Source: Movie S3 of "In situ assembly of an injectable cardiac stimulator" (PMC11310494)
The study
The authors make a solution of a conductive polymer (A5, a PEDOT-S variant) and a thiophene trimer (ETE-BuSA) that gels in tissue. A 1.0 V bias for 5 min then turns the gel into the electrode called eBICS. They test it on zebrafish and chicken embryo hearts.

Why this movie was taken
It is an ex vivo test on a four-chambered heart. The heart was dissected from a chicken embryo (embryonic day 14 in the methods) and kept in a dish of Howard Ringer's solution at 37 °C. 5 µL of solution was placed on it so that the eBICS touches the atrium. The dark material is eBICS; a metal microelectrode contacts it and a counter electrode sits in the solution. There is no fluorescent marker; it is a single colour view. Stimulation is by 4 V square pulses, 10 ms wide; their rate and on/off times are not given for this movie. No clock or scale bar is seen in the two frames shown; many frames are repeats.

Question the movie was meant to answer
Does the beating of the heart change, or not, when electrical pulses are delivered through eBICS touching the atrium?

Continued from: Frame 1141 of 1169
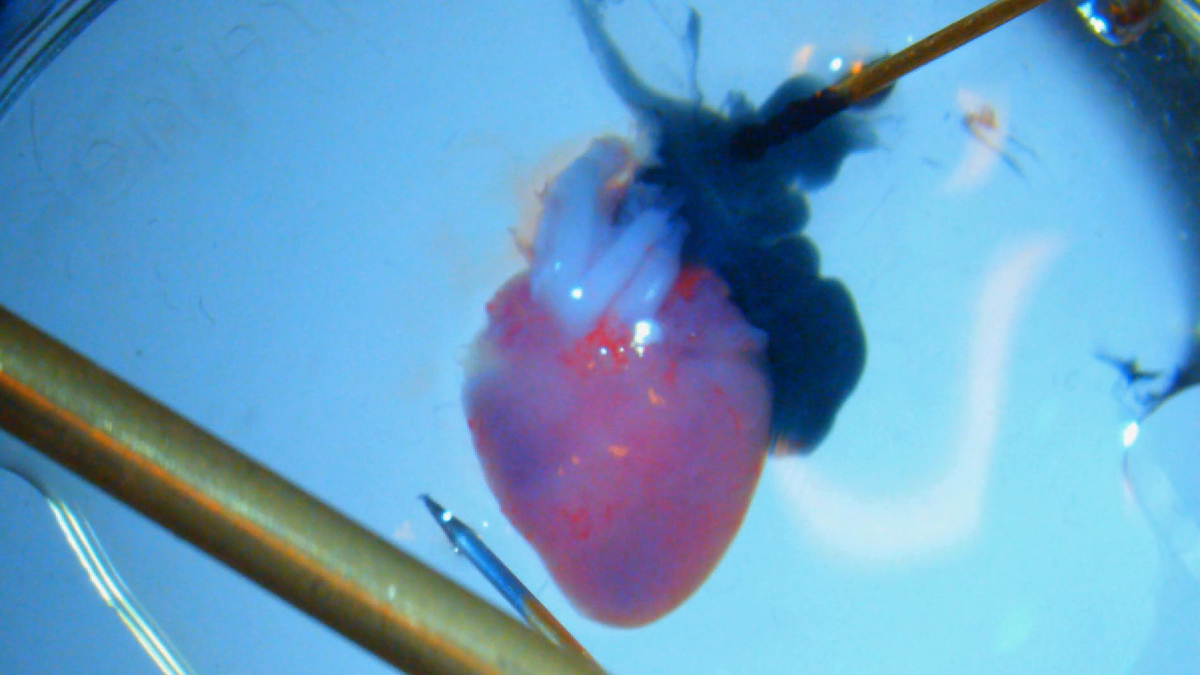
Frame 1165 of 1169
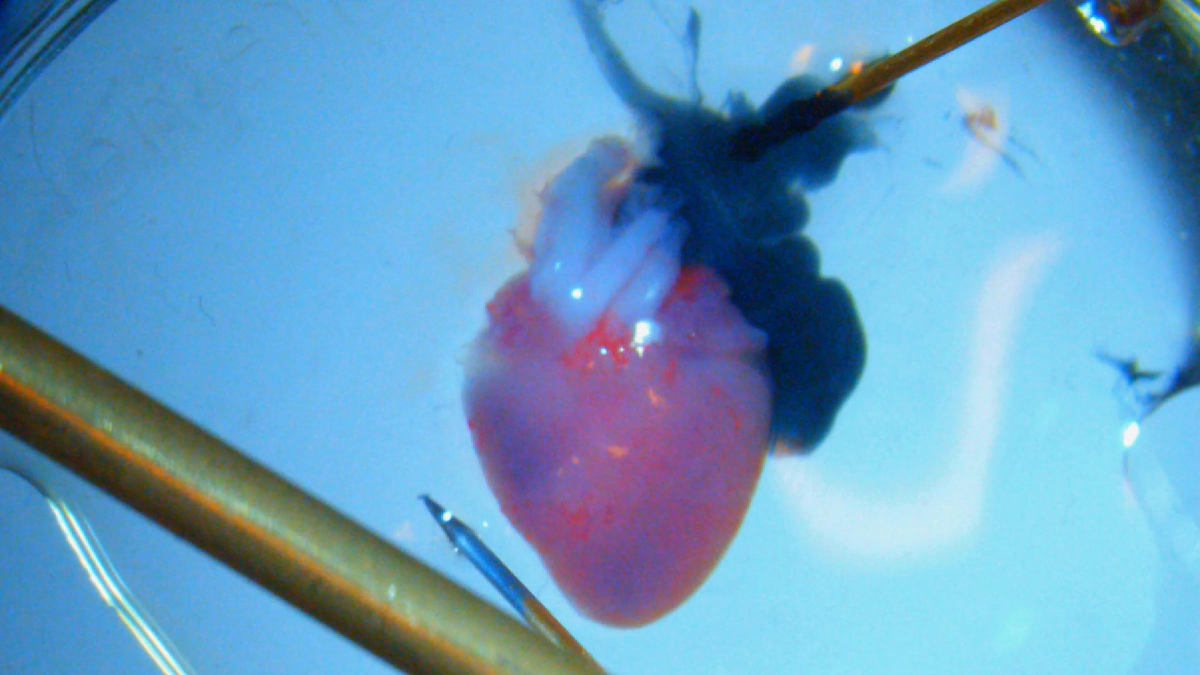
The heart stays in diastole with the stimulation marker still absent; neither atria nor ventricles move in any image. The pause since the 985 beat is now about 180 frames, which fits sparse, irregular spontaneous beating.

It also shows that the 224-frame pause between the beats at 671 and 895 is not exceptional. Similar pauses occur before the pulses (170 frames) and long after them, so overdrive suppression is not needed to explain it. An unsteady pacemaker in unperfused tissue would do, and the silent atria argue against atrioventricular block.

Overall, beating very probably speeds up with pulses through the eBICS: at least six contractions fall within the 161 frames of the marker, with intervals down to about 12 to 24 frames, against three in the 500 frames before it and two from 700 frames to the end. Under the marker the ventricles at first also relax incompletely, mainly on the gel side. Whether each pulse captured a beat, and whether excitation entered through the atrium or reached the ventricle directly, remains unshown.

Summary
This isolated chick heart generates its own beat: pacemaker cells excite the atria, the atrioventricular junction relays the impulse after a delay, and ventricular muscle contracts as calcium rises. The ventricles and the atrial appendages beside the great arteries can both be read. In every spontaneous beat the atrial appendage opposite the eBICS draws in slightly first, and 12 to 20 frames later both ventricular flanks move in and the apex lifts.

No clock is shown, so times are frame numbers, and the picture is refreshed only about every six frames. Before the stimulation marker, beats occur at about 131, 215 and 385, each led by the atria (119, 197, 365). The marker is on from about 501 to 662. A contraction appears at 509; the ventricles then stay partly narrowed, mainly on the gel side, until about 595, with beats at 557, 575 and 587, followed by full, stronger beats at 611 and 635. One more strong beat at 671 follows the end of the marker, without visible atrial lead. Spontaneous atria-first beats return at 895 and 985, and none follows through 1165. The muscle still relaxes after stimulation, and the gel stays in place.

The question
Yes, very probably: beating speeds up while pulses are delivered through the eBICS. At least six contractions fall within the 161 frames of the marker, with intervals down to about 12 to 24 frames, against 84 to 224 between spontaneous beats. The first comes within about eight frames of the marker's onset, and fast beating ends within about ten frames of its end. In the authors' control with metal electrodes (Movie S4), another heart beats only once during a first marker period of about 300 frames, while the electrodes are held away from it, no faster than outside it. I assume the marker denotes pulses. The pulse times are unseen and there is one stimulation episode, so one-to-one capture is not shown. Entry through the atrium is not shown either, since at the fast rate atrial and ventricular movements overlap.

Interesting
1. Spontaneous beating is sparse and irregular, and the slow step is probably the pacemaker. No atrial contraction was seen without a ventricular one following, which argues against atrioventricular block. Unperfused chick hearts of this day are known to beat slowly (PMC11427115). I am confident of the pattern and moderately of the cause, since only part of the atria shows. Atrial and ventricular electrograms, with and without perfusion, would test this.

2. The gel-side ventricular margin moves in about as much as the opposite flank but relaxes later, and under the marker it stays drawn in for some 80 frames. A thicker left ventricle, restraint by the gel, or direct current into that wall could explain this. Confidence is high in the lag and low in the cause. Mapping activation with the gel on either side would separate these.

3. Beats late in stimulation and after it narrow the lower ventricle by about 10 to 13%, against about 7% before. Calcium loaded during rapid beating may strengthen later contractions. Confidence is moderate, because peaks fall between images. High-speed calcium imaging with paced pauses would test it.

